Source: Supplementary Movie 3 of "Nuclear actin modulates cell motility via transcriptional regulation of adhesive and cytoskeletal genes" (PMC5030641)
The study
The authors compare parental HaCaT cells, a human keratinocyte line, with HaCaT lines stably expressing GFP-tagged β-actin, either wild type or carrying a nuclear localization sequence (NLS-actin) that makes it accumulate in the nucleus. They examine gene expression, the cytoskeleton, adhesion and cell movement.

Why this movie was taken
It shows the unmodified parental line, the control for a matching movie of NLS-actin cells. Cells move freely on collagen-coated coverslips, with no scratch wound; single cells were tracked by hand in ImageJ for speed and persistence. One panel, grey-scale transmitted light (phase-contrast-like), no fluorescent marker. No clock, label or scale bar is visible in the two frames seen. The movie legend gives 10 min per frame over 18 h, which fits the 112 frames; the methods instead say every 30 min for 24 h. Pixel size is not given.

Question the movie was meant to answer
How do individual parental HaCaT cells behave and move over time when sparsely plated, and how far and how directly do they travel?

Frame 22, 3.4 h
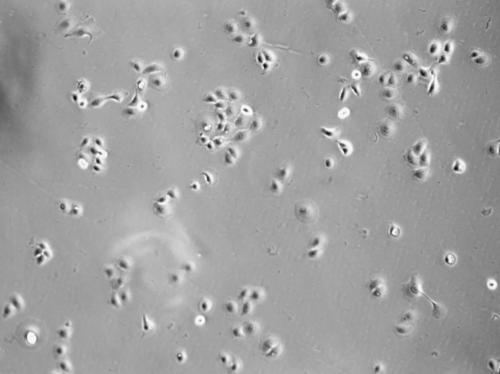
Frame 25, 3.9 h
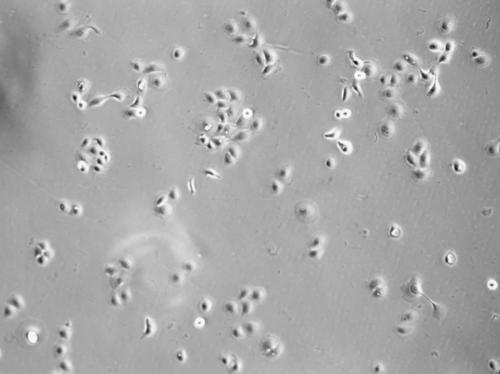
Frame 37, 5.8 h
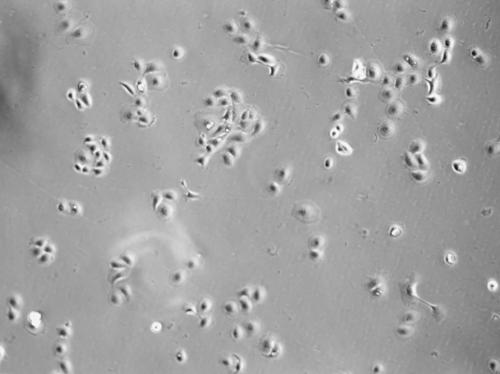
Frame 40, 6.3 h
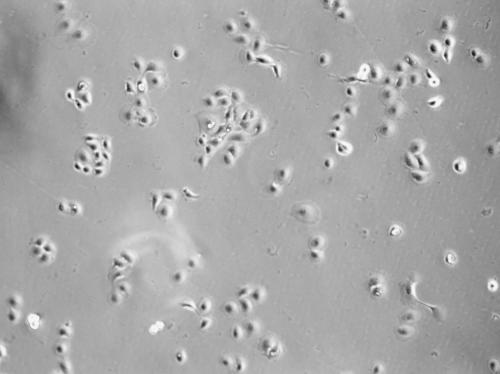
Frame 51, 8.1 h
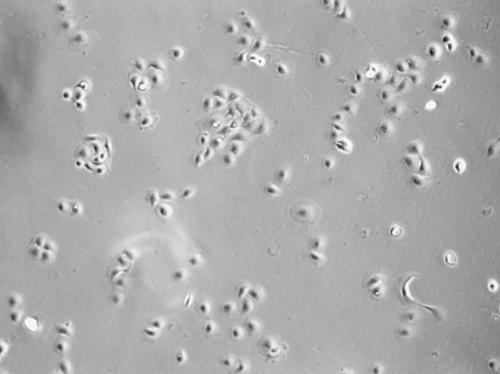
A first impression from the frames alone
Newborn sisters become crescents and separate on opposite courses, linking travel to recent division. Seen: the clearest separations involve recent daughters lying crosswise to the line between them and moving apart. Many solitary cells that did not divide hardly moved. Other sisters did not separate, including the left-edge four and the lower-margin pair that nested side by side from about 8.6 h. Inference: cytokinesis may leave a mirror-image polarity, and a contact decision may then make sisters part or stay. If so, mean speed in this control depends partly on how many divisions fall inside the tracking window, which matters when comparing it with another line.

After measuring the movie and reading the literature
A few newborn sisters part; most stay together
In one sparse field of human skin cells, 4 of 17 newly divided sister pairs crawled well apart within about three hours and 13 stayed close, and leaving out the hours after division barely changed the average speed.

The test that matters most came out against the general claim: of 17 parental sister pairs that could be scored in sparse areas, 4 parted widely within about three hours and 13 stayed close. No cause can be tested, because the movie has no marker and no perturbation.

What is seen is attractive but limited. A keratinocyte rounds, splits into a bright doublet and re-spreads as two compact cells side by side. Two of the four named pairs then clearly part: the one below the island, from about 9 to 24 px between f16 and f28, and the south-east one, from about 9 to 22 px in the last hour, as crosswise crescents. A third pair stretched into arcs of a ring; the fourth had no time to part.

Opposite courses are not the rule. Among 11 pairs in which both sisters moved, 3 went opposite ways and 5 the same way, not distinguishable from chance. The first pair turned about 54 degrees as it opened. Crescents are not particular to newborns: one lone crescent migrated for five hours before dividing, and its daughters stayed together for eleven.

Is birth linked to travel? In the parental movie, only weakly: 10 of 16 newborn pairs were faster than the typical older sparse cell (p=0.10), and only 3 of 8 slowed with age. In the NLS-actin movie the link is clearer: 10 of 12 faster (p=0.005) and 9 of 10 slowing (p=0.004). Parental sisters did not part significantly more often than older touching pairs (4/17 against 6/63, p=0.21). Only pooling both lines, or counting dependent windows, gives p near 0.03. Against this, the mothers of two named pairs hardly moved before division, so in single cases motility does begin at birth.

The warning about the control fails in my tracks. Leaving out the first two hours near births changes mean speed from 1.61 to 1.57 px/h, and in NLS-actin from 1.05 to 1.00; leaving out four hours keeps the ratio of the lines at 1.53 to 1.55.

The source paper plots tracks, speed and persistence (Figure 4); the text searched, Figure 5 and the supplement do not treat sisters. Parting sisters and a speed rise at division are published for MCF-10A (PMC4049640), and a stay-or-part split for intestinal organoids (PMC5702049). What remains new is a small HaCaT tally. The lower parting in NLS-actin, 1 of 14, is well within chance (p=0.34).

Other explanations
1. Mirror-image polarity from cytokinesis (first reader), about 10%. For: symmetric m24 crescents. Against: opposite headings in only 3 of 11 pairs and same-way in 5 of 11; doublets often rest 1-2 h first; m1 turned; m7 nested in parallel.
2. Motile-cell heterogeneity unrelated to birth, about 30%. For: a lone cell migrates as a crescent from f1 to f32 before it divides, and its daughters stay together for 11 h; a non-dividing neighbour becomes a crescent at f112; parental speed tests are not significant and show no fading with age. Against: the NLS-actin result and the inert mothers of m24 and m25.
3. Geometric exclusion alone, about 5%: older touching pairs part less (6 of 63), but not significantly so in the parental line.
4. Drift or tracking error: excluded for the pairs followed by eye.
Claim that births distort mean speed: came out AGAINST. Excluding the first 2 h near births gives 1.61 to 1.57 px/h parental and 1.05 to 1.00 NLS; first 4 h gives 1.52 and 0.98, ratio 1.53 to 1.55. This is my automatic average; the authors' 10 hand-picked cells per field cannot be checked.

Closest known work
PMC4049640 (opened by passages), nearest: MCF-10A epithelial cells; 'the two daughter cells move away in opposite direction from the original location of the mother cells', with higher speed at the start of the cycle. Same: parting sisters and a speed rise at birth. Differs: their rise is marked at cytokinesis itself; no stay-or-part count in the passages read.
PMC10553821 (opened by passages): newborn skin mesenchyme migrates fast for 3 h, then slows; epithelial sisters stay adjacent. Same: early burst. Differs: cell type, tissue tension.
PMC5702049 (opened by passages): about 30% of intestinal organoid sisters separate and 70% stay. Same: a stay-or-part split like 4 of 17. Differs: caused by intervening neighbours in 3D.
PMC5823655 (opened by passages): fibroblast daughters pull the bridge apart.
Left as new: only the tally in HaCaT (4 of 17) and NLS-actin (1 of 14).

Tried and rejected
- Pre-division speed of mothers by automatic tracks: only 1 parental and 4 NLS mothers linked through rounding, so no test; mothers of a few pairs viewed instead.
- Automatic seeding failed for m1 (read by hand) and for NLS k15, k21, k351; k15 and k21 judged by eye as staying, k351 dropped as unclear.
- Neighbour-matched newborn comparison: parental 2-3 neighbours p=0.13 and 4 or more p=0.13; NLS significant only with 2-3 neighbours.
- Bright non-dividing or dying cells among the candidates were dropped.
- Earlier reading that parental newborns slow with age was withdrawn after the paired test (3 of 8).
- E-cadherin blocking and polarity markers: cannot be tested here. Micron scale unknown.

